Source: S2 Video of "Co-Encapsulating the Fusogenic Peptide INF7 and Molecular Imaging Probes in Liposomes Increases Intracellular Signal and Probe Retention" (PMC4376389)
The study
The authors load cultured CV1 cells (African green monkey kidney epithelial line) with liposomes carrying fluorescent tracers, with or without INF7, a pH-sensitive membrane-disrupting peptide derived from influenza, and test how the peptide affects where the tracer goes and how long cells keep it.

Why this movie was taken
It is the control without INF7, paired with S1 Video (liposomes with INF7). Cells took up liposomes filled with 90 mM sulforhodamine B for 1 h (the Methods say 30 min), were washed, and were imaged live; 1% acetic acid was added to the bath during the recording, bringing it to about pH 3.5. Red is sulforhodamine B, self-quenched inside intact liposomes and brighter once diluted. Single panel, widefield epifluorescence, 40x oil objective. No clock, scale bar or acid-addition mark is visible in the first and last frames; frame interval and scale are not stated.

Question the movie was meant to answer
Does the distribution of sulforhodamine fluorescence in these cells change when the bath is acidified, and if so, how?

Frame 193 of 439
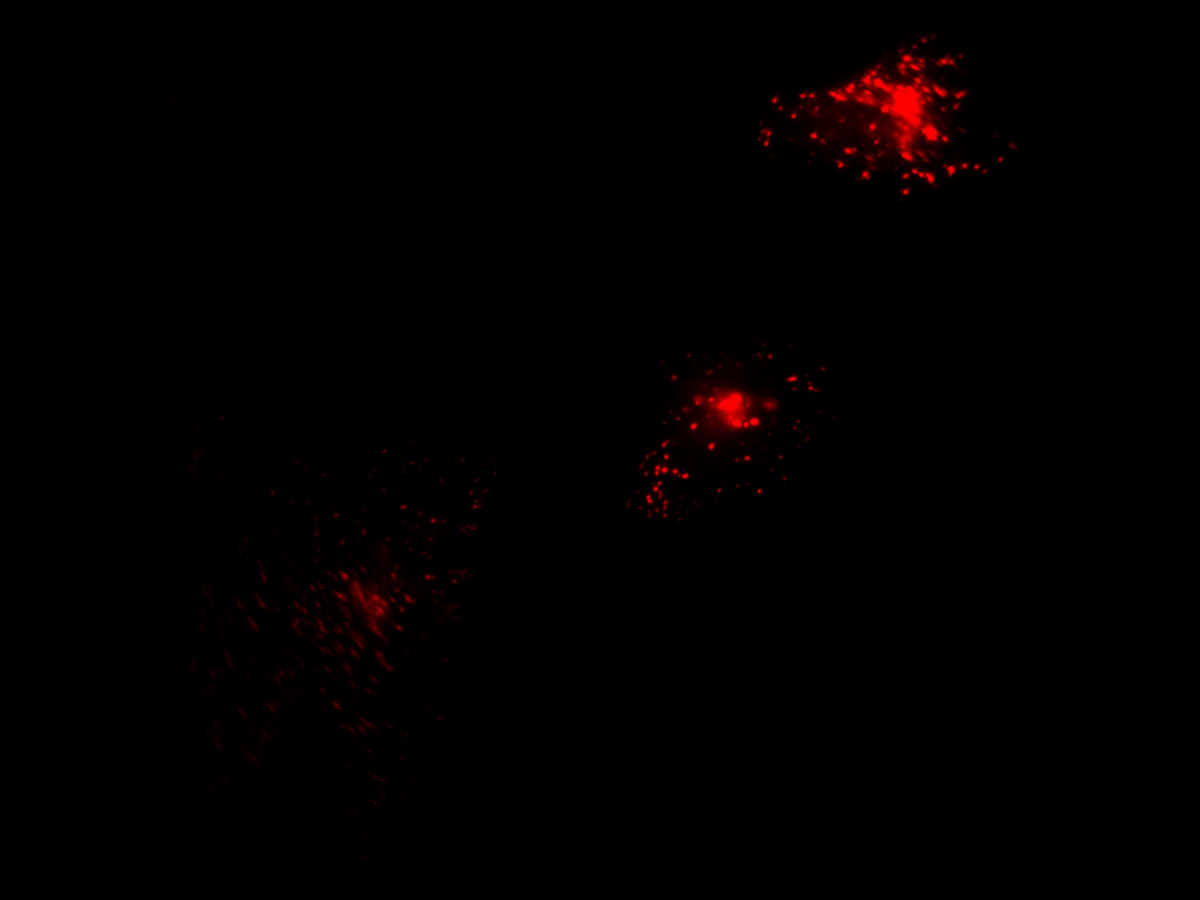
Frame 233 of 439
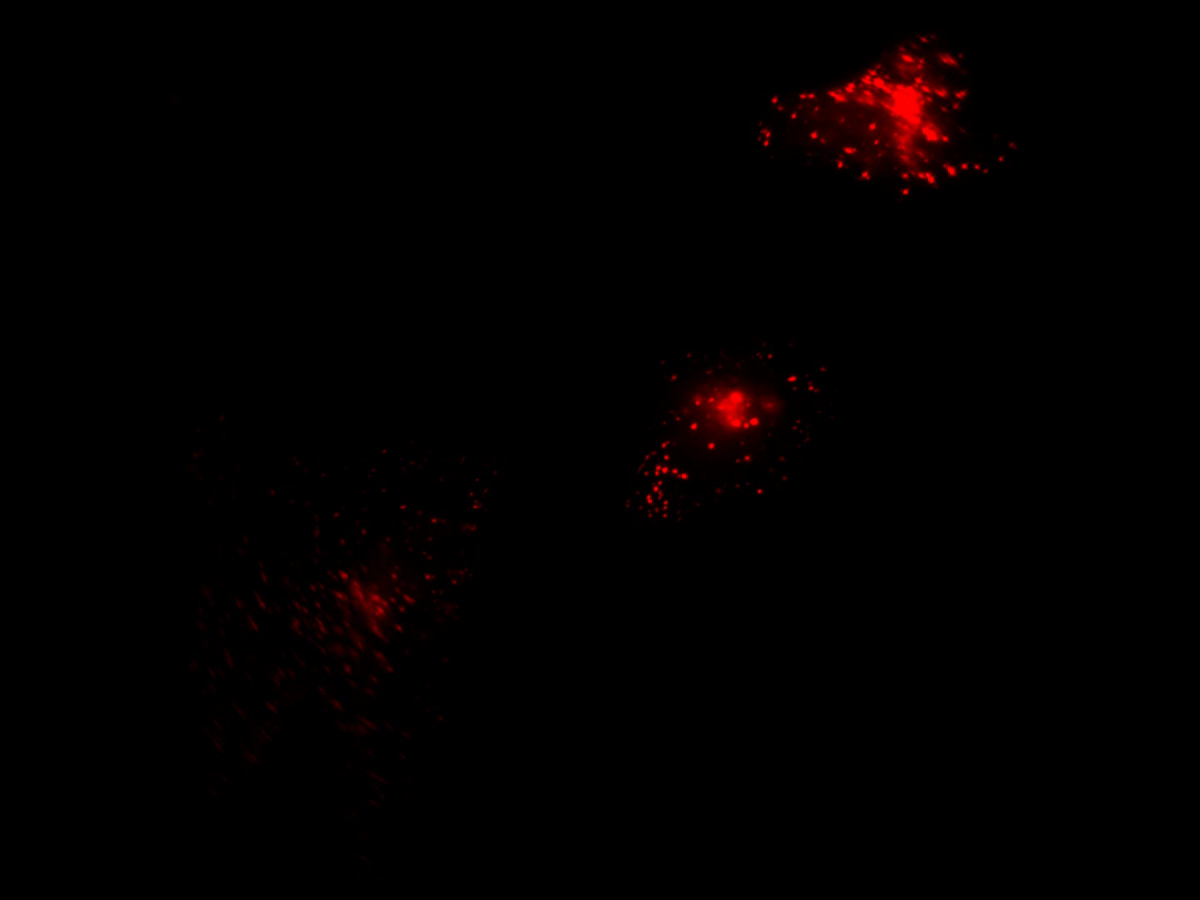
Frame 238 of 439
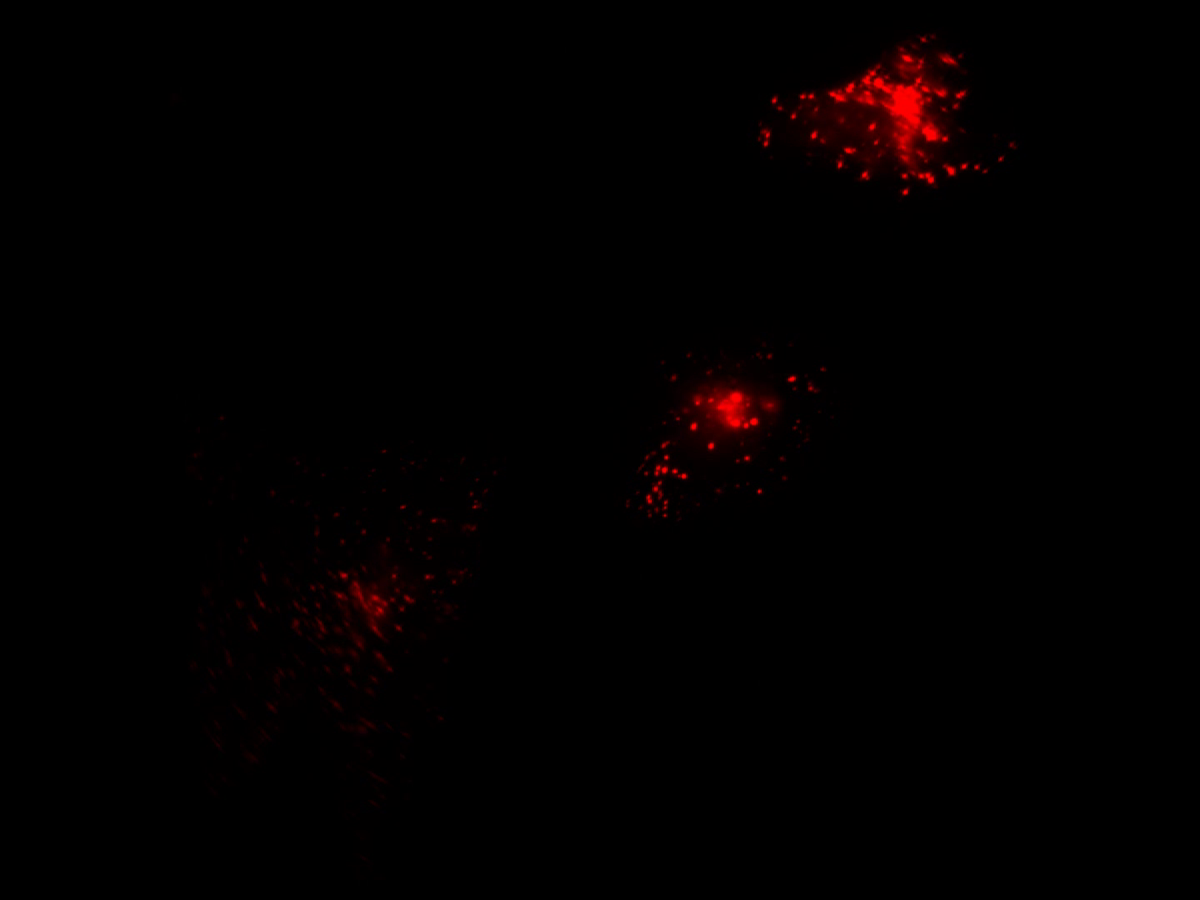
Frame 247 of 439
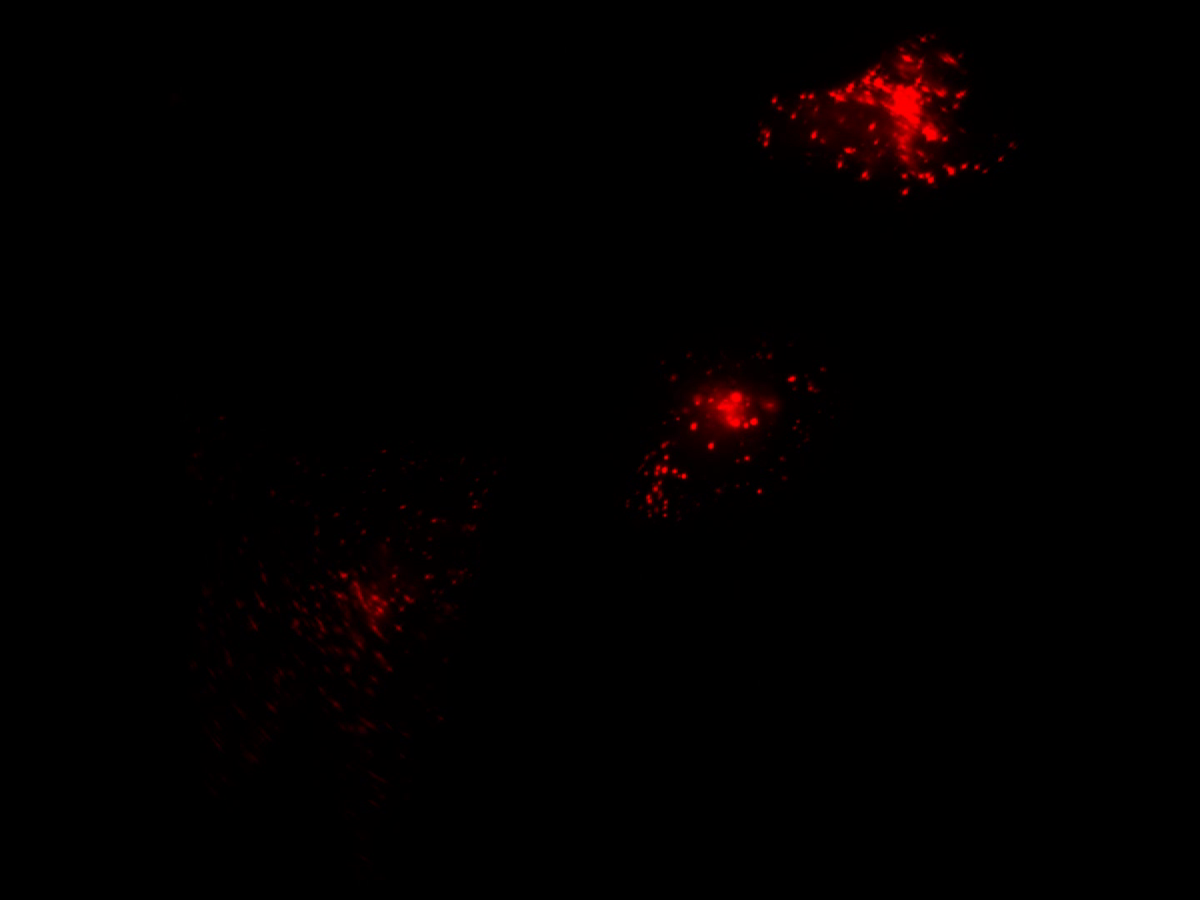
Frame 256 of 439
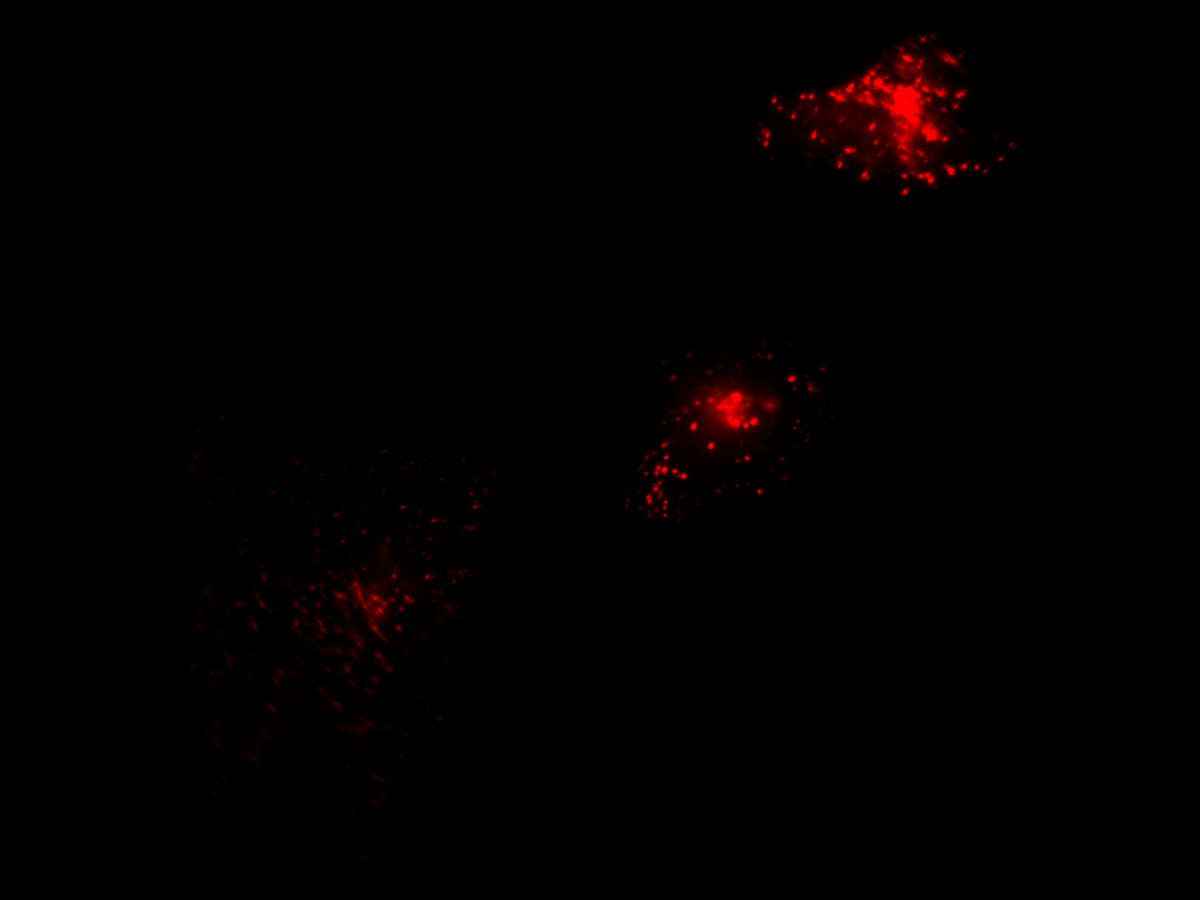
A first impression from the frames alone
Endosome and lysosome transport stops almost at once after acidification while most compartments keep their dye. Seen: puncta shift against fixed neighbours from 127 to 167 and across the card to 193. From about 201 the puncta that can be matched keep the same pattern to 439. The notes measured about one punctum in ten displaced per new image before the card and almost none after. Established: undissociated acetic acid crosses membranes, and cytosolic acidification immobilises particles in yeast. Inference: transport is lost before any large-scale membrane failure, through motor or ATP failure, microtubule loss, a stiffened cytoplasm or partial acid fixation. The small jiggle of tethered vesicles should also be lost if the cytoplasm has gelled, but not if only the motors have stopped. This matters for the assay, because the cells that test release may no longer be physiologically alive.

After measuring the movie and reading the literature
Dye-filled vesicles stop moving after acid is added
In the two available movies of living monkey kidney cells, dye-filled vesicles that had been moving about nearly stopped within the first few images (about 15 seconds or less by the paper's own time axis) after acetic acid was added, with or without the membrane-disrupting peptide being tested.

Untested first: there is no mock addition, pH sensor, viability dye, washout or inhibitor comparison, so what follows establishes an event, not its cause or mechanism.

Before the card, vesicles in the control movie move normally: over five image intervals (144-167) 88 of 280 puncta moved more than 1.5 px and 65 were lost. After it, over about twenty intervals (238-332), 2 of 294 moved and 20 were lost. All 3 of 3 cells agree: 31/85 against 0/88, 25/74 against 0/73, 32/121 against 2/133. Movement is still normal across the card (41 of 276) and has nearly ceased by the third image after it (197-206: 1 of 301 moved).

The encoder partly repeats alternate late images, so I rely on widely spaced comparisons, and a synthetic 3 px shift of 20% of puncta was recovered as 20.7%. Fig 4B is sampled every 5 s throughout; S1 aligns with it at 5 s per new image, S2 only roughly. Arrest is not absolute: residual displacement of 0.2-0.4 px builds up over about 100 s, and some puncta disappear.

The +INF7 movie also slows: 176 of 586 moved before, 24 of 623 after, over four intervals. But lost puncta remain common (133 and 86), and the combined measure only halves, since dye release removes puncta. Its first post-card comparison is already quiet (10 of 553), unlike the control's, so the delay differs or the gap does. INF7 is not required; two recordings are the whole sample.

The likely cause, by inference, is acid poisoning, cytosolic acidification or light fixation by about 1% acetic acid. Adding fluid is an uncontrolled alternative. Motor, ATP, microtubule and cytoplasm-stiffening explanations cannot be separated: jitter is at the codec floor. The reader's 'before any membrane failure' is not shown, because control sigma/F falls and brightness rises over the same images.

The paper says the control showed no change in appearance. Fig 4 was opened, with S1 Fig and Figs 5 and 8; none plots motion, and the text search found no viability test.

The nearest paper opened, PMC4850707, shows that acidification, including by a permeable weak acid, slows particles in yeast and other simple eukaryotes. New here is only a mammalian, harsh-acid case; moderate acidity is reported to move lysosomes outward (PMC8152284). Searches covered titles and abstracts only. The use is a caution: this assay reads release in cells whose traffic has stopped. That is expected at such a dose.

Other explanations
1) Repeats or shorter intervals after the card: for, paired images; against, independent-looking refreshes about twenty images apart still match (2 of 294 moved), image values keep changing, and Fig 4B spacing is constant. S2's own interval is aligned only approximately. About 3%. 2) Codec hiding motion: possible for sub-pixel jitter; not for multi-pixel displacement across refreshes. About 2%. 3) Light damage or gradual rundown: pre-card motion declines little, 0.185 to 0.153 moved-or-lost, and both movies stop at the card. About 3%. 4) Adding fluid (mechanical, temperature, osmotic): uncontrolled; would have to last minutes. About 7%. 5) Cytoplasm solidifying as in yeast, as the leading step rather than poisoning or fixation: compatible, untested. About 10-15%.

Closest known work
Nearest opened: PMC4850707 (passages), Munder et al. 2016: cytosolic acidification, including by permeable sorbic acid with glucose present, reduces particle mobility in budding yeast (also acid-buffer tests in S. pombe and Dictyostelium), attributed to a solid-like cytoplasm; it also says energy depletion stops motor movement in mammalian cells. Same: permeable acid, then loss of intracellular mobility. Left as new: the same kind of arrest for endolysosomes in one mammalian line (CV1) under harsh acetic acid, timed in an endosomal-escape assay. PMC8152284 (review, passages): moderate extracellular acidity shifts lysosomes outward, citing Heuser 1989 and Parton 1991 (neither opened); differs, redistribution rather than arrest. PMC4718621 (passages): acidic pH drives outward lysosome traffic; differs likewise. PMC3908945 (passages): normal lysosome motion is ATP-dependent transport plus diffusion; no acid test in the passages read. PMC6600388 (not opened; abstract): pH-selective lytic peptides.

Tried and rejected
Pixel differencing alone (mixed with codec settling and brightening). Sub-pixel jitter as a gel-versus-motor test (at codec floor). Counting every 4.5-frame step after the card as a fully new image. One-by-one mapping of S2 images to Fig 4B (approximate; S1 aligns better). Late S1 puncta tracking (confounded by dye release). Per-cell median intensity (clipped to zero). First tracking run gave no output, rerun in checks. The first version's claim that pre-dispersal arrest was clean in S1 is narrowed: it is partial and confounded from about frame 216.

